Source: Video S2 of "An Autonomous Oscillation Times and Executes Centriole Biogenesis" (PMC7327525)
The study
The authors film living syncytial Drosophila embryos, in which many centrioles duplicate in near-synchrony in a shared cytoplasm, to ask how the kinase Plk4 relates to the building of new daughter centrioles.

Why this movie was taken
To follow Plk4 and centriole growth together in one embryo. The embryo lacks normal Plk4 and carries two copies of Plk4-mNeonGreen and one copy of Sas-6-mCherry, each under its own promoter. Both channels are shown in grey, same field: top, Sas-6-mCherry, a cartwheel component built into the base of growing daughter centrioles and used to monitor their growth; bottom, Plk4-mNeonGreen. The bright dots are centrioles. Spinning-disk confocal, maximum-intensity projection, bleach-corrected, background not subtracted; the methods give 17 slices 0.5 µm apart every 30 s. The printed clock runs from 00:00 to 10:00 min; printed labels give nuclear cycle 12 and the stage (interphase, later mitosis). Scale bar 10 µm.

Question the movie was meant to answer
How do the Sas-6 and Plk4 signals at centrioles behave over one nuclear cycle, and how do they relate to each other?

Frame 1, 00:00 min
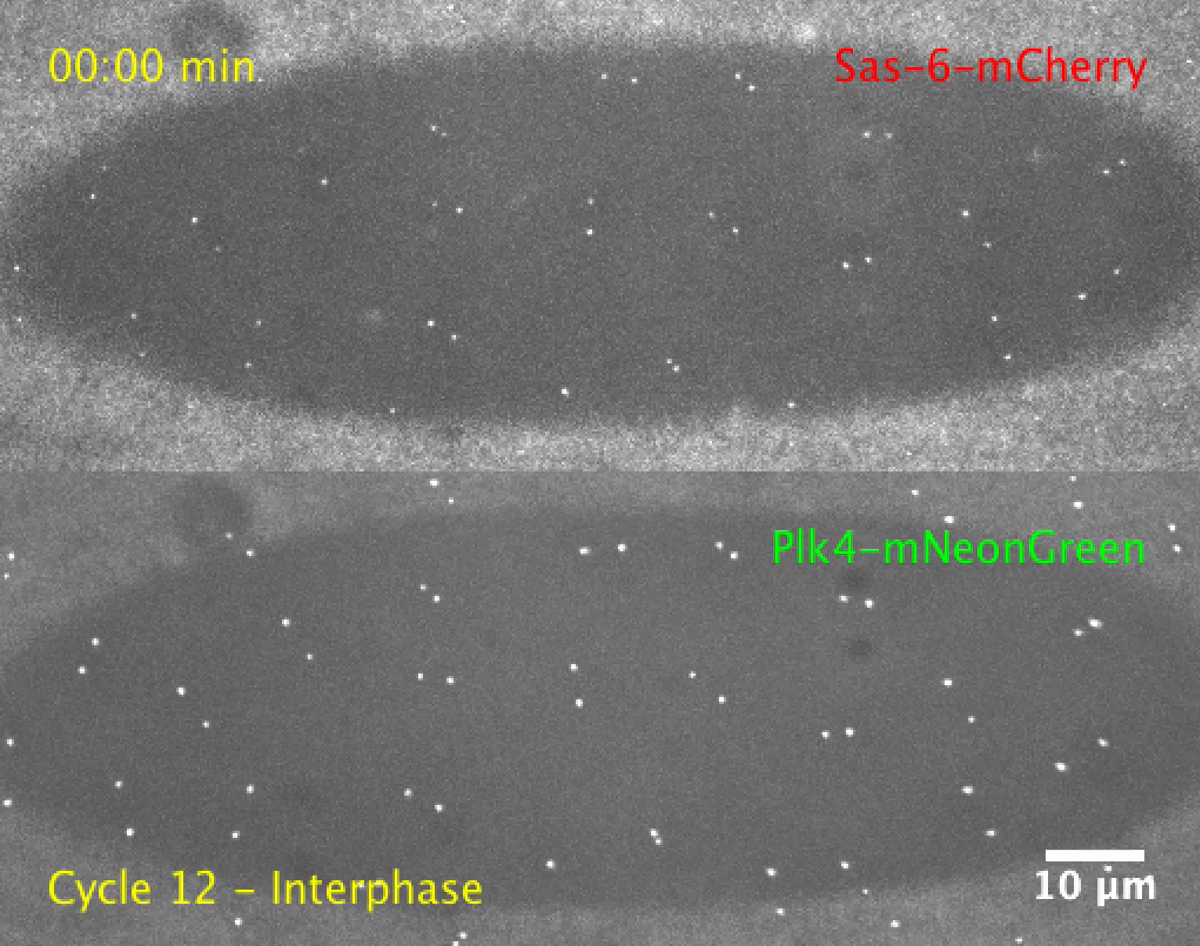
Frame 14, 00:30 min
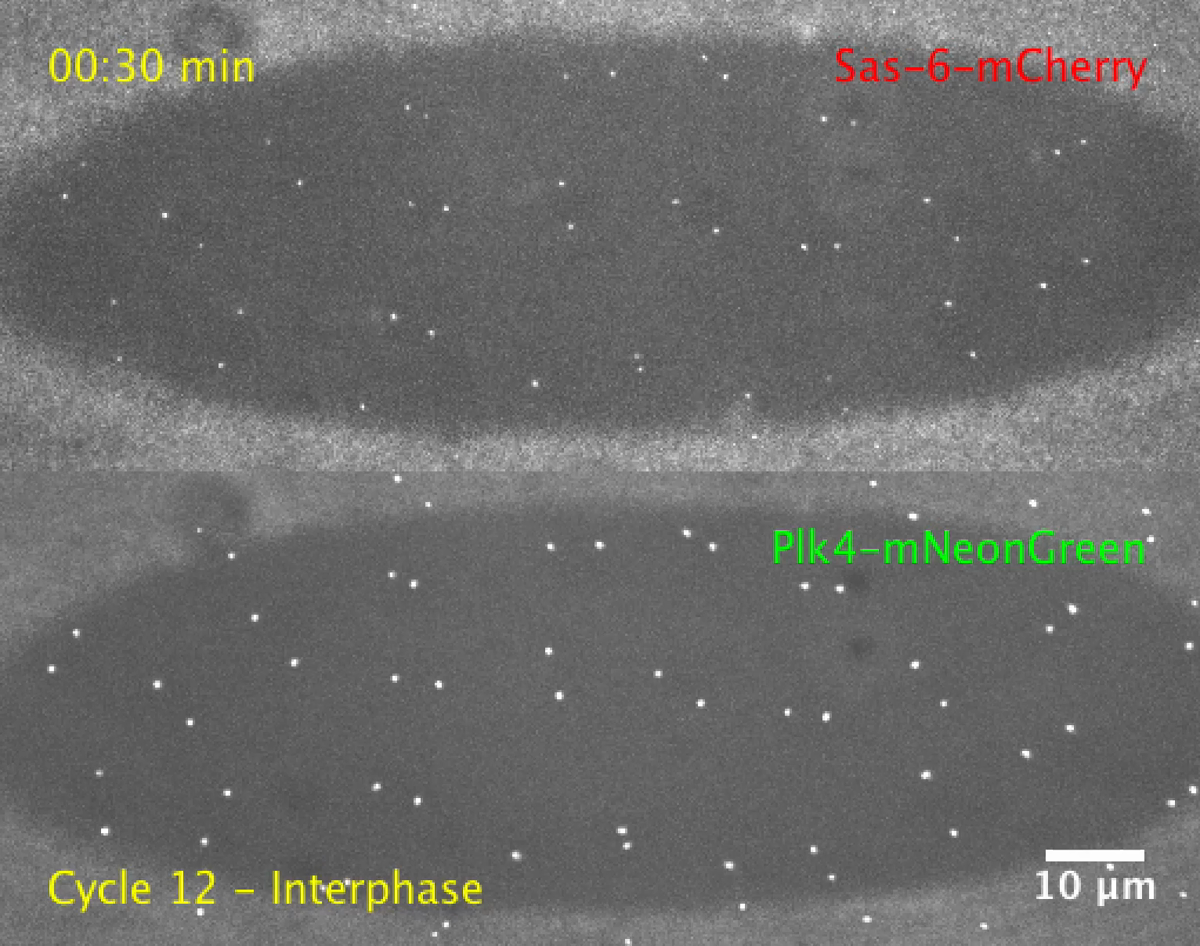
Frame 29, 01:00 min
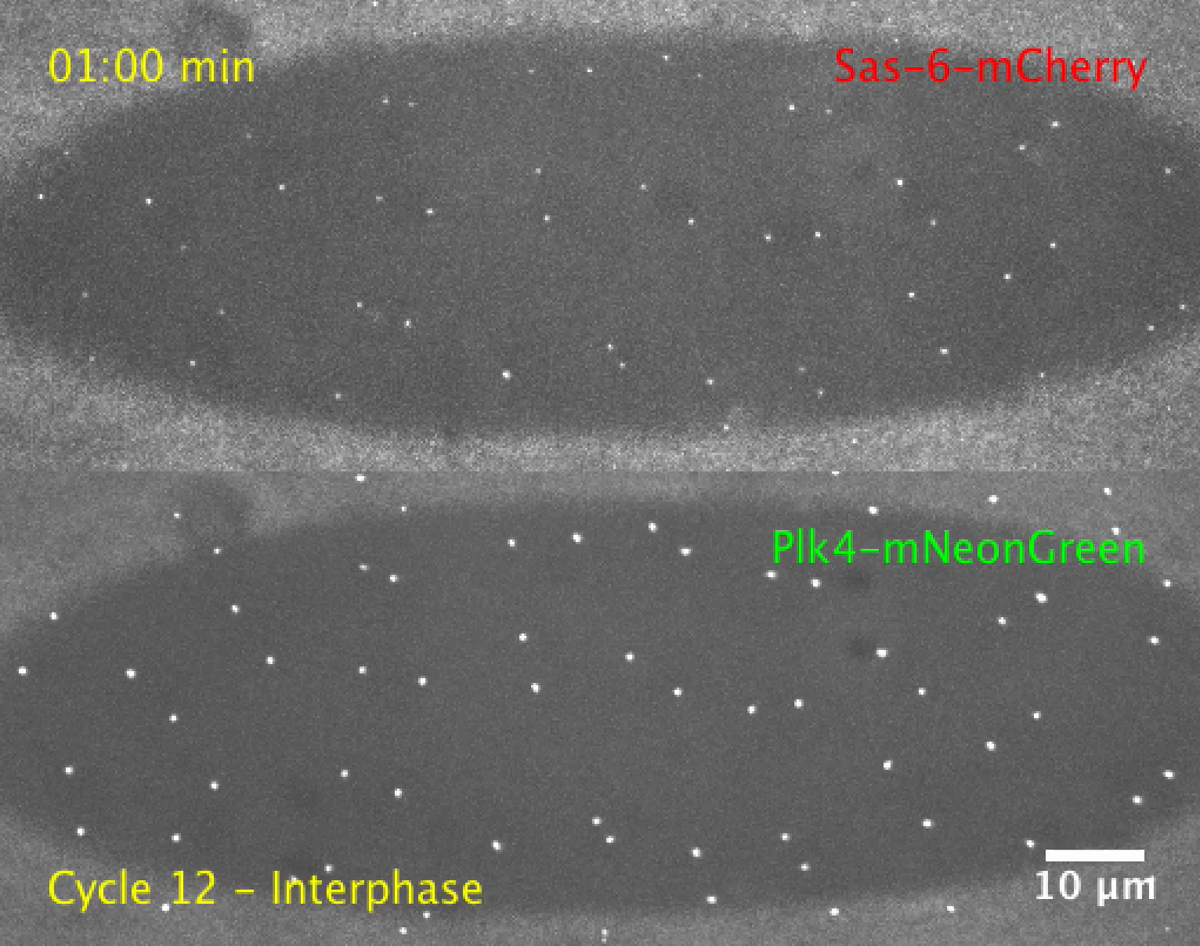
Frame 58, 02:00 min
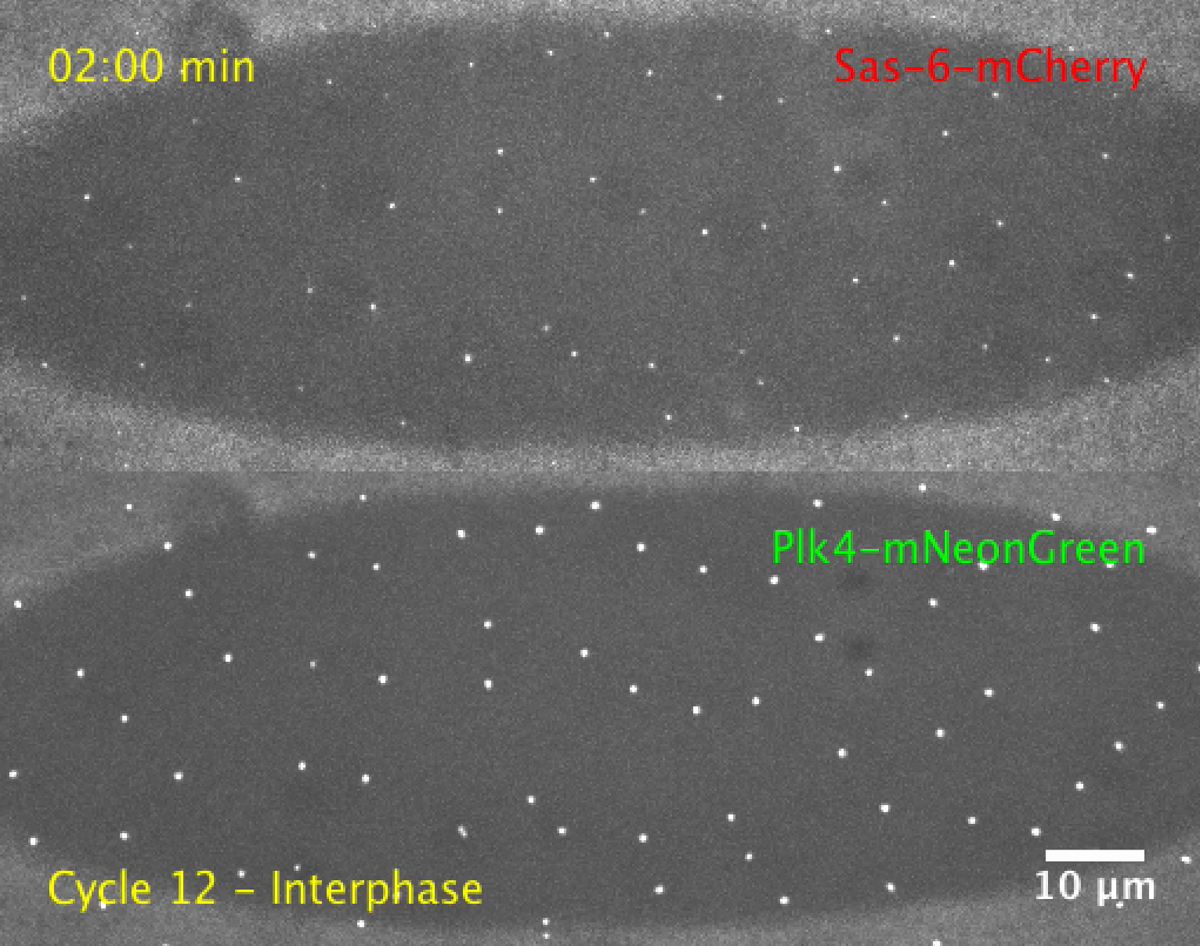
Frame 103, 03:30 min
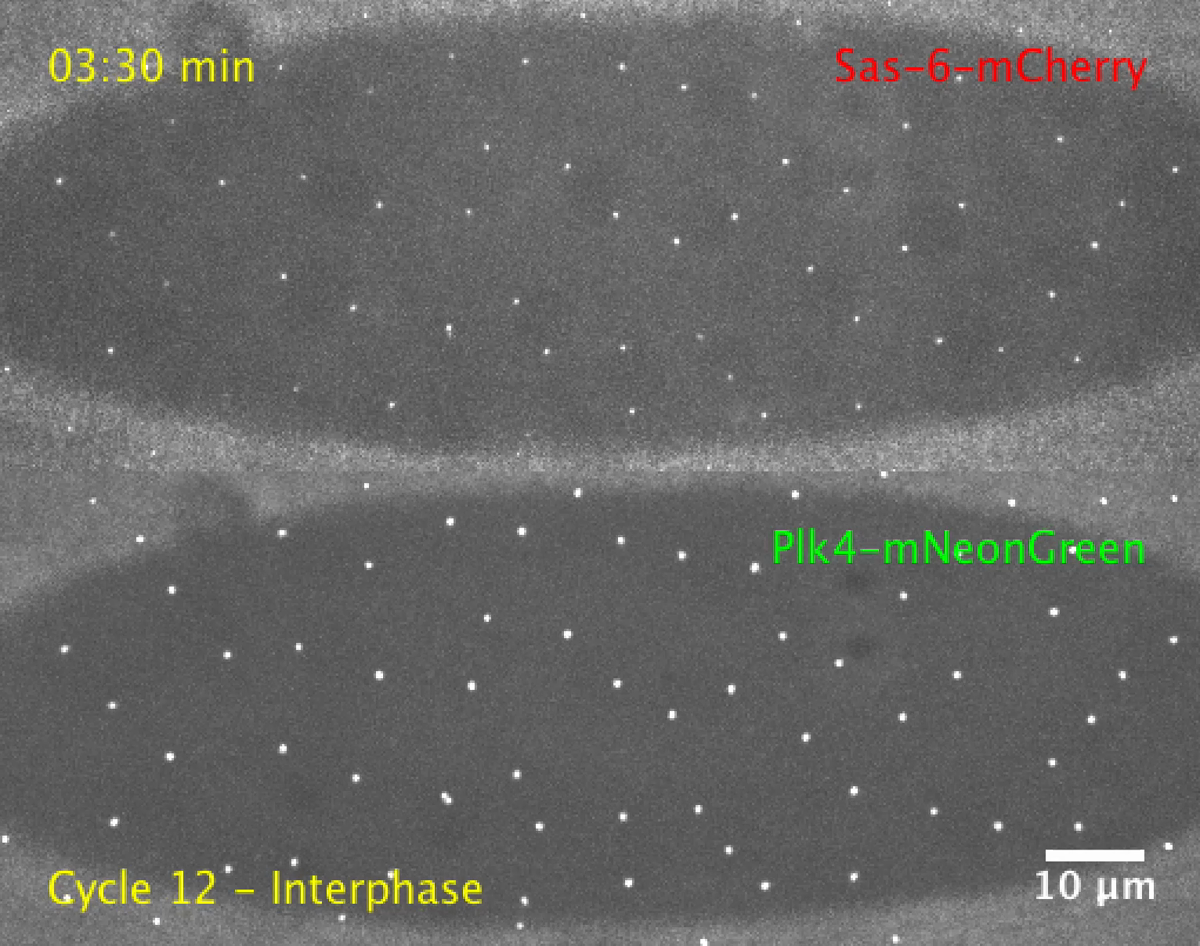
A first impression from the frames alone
One centriole unit never separates like the others and stays a linked doublet through interphase into mitosis. Seen: a single dot with about twice the average Sas-6 and no partner within 9 µm looks double by 02:00 and resolves at 04:30. It then travels several µm as a unit at about 1-1.5 µm spacing until 10:00, while ordinary sisters sit 7-10 µm apart. Established: sisters normally disengage and move to opposite sides of a nucleus, and a spindle needs two poles. Inference: this may be a sister pair that failed to separate, a centriole with a prematurely detached daughter, or a centriole pair detached from its nucleus. If both centrioles share one side of a nucleus, that nucleus should form a monopolar or abnormal spindle and might later be discarded. The co-travel argues against two centrioles passing by chance. The cause could be spontaneous or could reflect the modified Plk4 and Sas-6 dosage.

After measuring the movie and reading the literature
A centriole pair without visible nucleus barely separates
In one fly embryo a single centriole pair stays about 1 µm apart for a whole cell cycle while the 19 other pairs tracked move several micrometres apart, and no nucleus is visible beside it, so it is probably, though not provably, a stray nucleus-free centrosome.

What could not be tested comes first: there is no DNA, nuclear-envelope or microtubule marker and no z-stack, so the nucleus's absence, the spindle outcome and the cause are inferred. Everything rests on one unit in one embryo.

In the syncytial fly embryo each nucleus begins interphase with a centrosome that splits; its two centrioles move to opposite sides of the nucleus and become the next spindle poles. One unit here does not do this. A solitary dot, 11.0 µm from its nearest neighbour and with 1.5-2.2 times ordinary Sas-6, is clearly two dots 0.6 µm apart in Plk4 by 2 min, double in both channels by 4.5 min and still only 0.9-1.6 µm wide until 10 min. Of 19 ordinary pairs tracked from birth, none measured was closer than 5.7 µm from 4.5 min on, and their median reached 11.3 µm. One ordinary pair also started at 1.0 µm but opened within 1.5 min. Much of the apparent journey is embryo drift; net of neighbours the unit moved 3.9 µm in 4.5 min against at most 2.2 µm, though its motion was ordinary in other intervals.

Nuclei exclude the faint Sas-6 background. Nine of nine interior pairs tested hold a round dark shadow; the doublet has none visible. This favours the reader's third option, a centrosome off its nucleus, over a monopolar spindle. The margin over the weakest pair is about one grey level, and a nucleus out of focus would be missed.

Free centrosomes are known in such embryos. Centrosomes detached from the envelope in a Cnn mutant often fail to migrate fully, and cen mutants have pairs that do not separate. The cycling control showed no pair unsplit from birth. Against a simple account, nucleus-free asters elsewhere do separate, and new pairs in arrested embryos mostly keep widening, whereas this one plateaus.

The members differ in Sas-6 (0.47, against 0.60-1.00 in 14 sister pairs), so one may be a small, early-detached daughter. Early Plk4 is about half an ordinary pair's and Sas-6 gain is low, but clipping, window choice and n = 1 make this only a lead.

Fig. 2, Fig. S3, the text passages found and the supplement do not report the unit; about 30% of such embryos hatch. Verdict: a real outlier, probably a stray centrosome, a new case of a known kind.

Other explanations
1) Failed separation on an ordinary cortical nucleus, leading to a monopolar spindle (about 15%): predicts an adjacent nuclear shadow, not seen, but an out-of-focus nucleus would escape this test. 2) Mother plus prematurely detached, smaller daughter (about 15%): favoured by lower-member Sas-6 (ratio 0.47) and little net Sas-6 gain; against, near-ordinary Plk4 on both members and a starting dot of 1.5-2.2x ordinary Sas-6. It can also be true of a nucleus-free centrosome. 3) Chance overlap at different depths (about 3%): against, origin in one dot and co-travel for 10 min; depth not available. The nearest third dot at 9 min is 6.2 µm from the unit; I assign it to another tracked pair from the overlay, but did not test this formally. 4) Non-centriolar Sas-6/Plk4 aggregate or fragment (about 6%): against, two discrete dots whose Plk4 rises and falls. 5) Display or compression artefact (<1%): seen in both separately offset channels over many time points.

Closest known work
Nearest opened: PMC8767211 (passages): Cnn-T1133A centrosomes detached from the nuclear envelope often do not fully migrate round the nucleus yet still assemble daughters; they stay near a nucleus and form a spindle pole. PMC3154958 (passages): free centrosomes arise by detachment from spindles or interphase nuclei or by duplicating independently of nuclei; other genotype, no Plk4/Sas-6 readout in the passages read. PMC9210305 (passages): cen mutant centrosomes that fail to separate or separate <3 µm; similar spacing, different cause. PMC10911390 (passages): nucleus-free gnu asters, which do separate. Left as new: only one further example, with live Plk4 and Sas-6 on a pair that has no visible nucleus. Archambault and Pinson 2010, Sibon 2000 and Takada 2003 are cited there, not opened.

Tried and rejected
First automatic Sas-6 tracking jumped to noise and was replaced by Plk4 tracking with a per-time-point channel offset up to 18 px. Low-threshold detections in a check were mostly noise, used only for the offset. Doublet Sas-6 in a check double-counts both members after 4.5 min and was not used for growth. Static close pairs near (247,63) in a check look like a fixed background feature. Some long mmc5 close-pair tracks lie at the field edge (x about 11-29) and may be artefacts; they were not used. Frame 314 jumps back to a near-copy of frame 1 and was excluded.

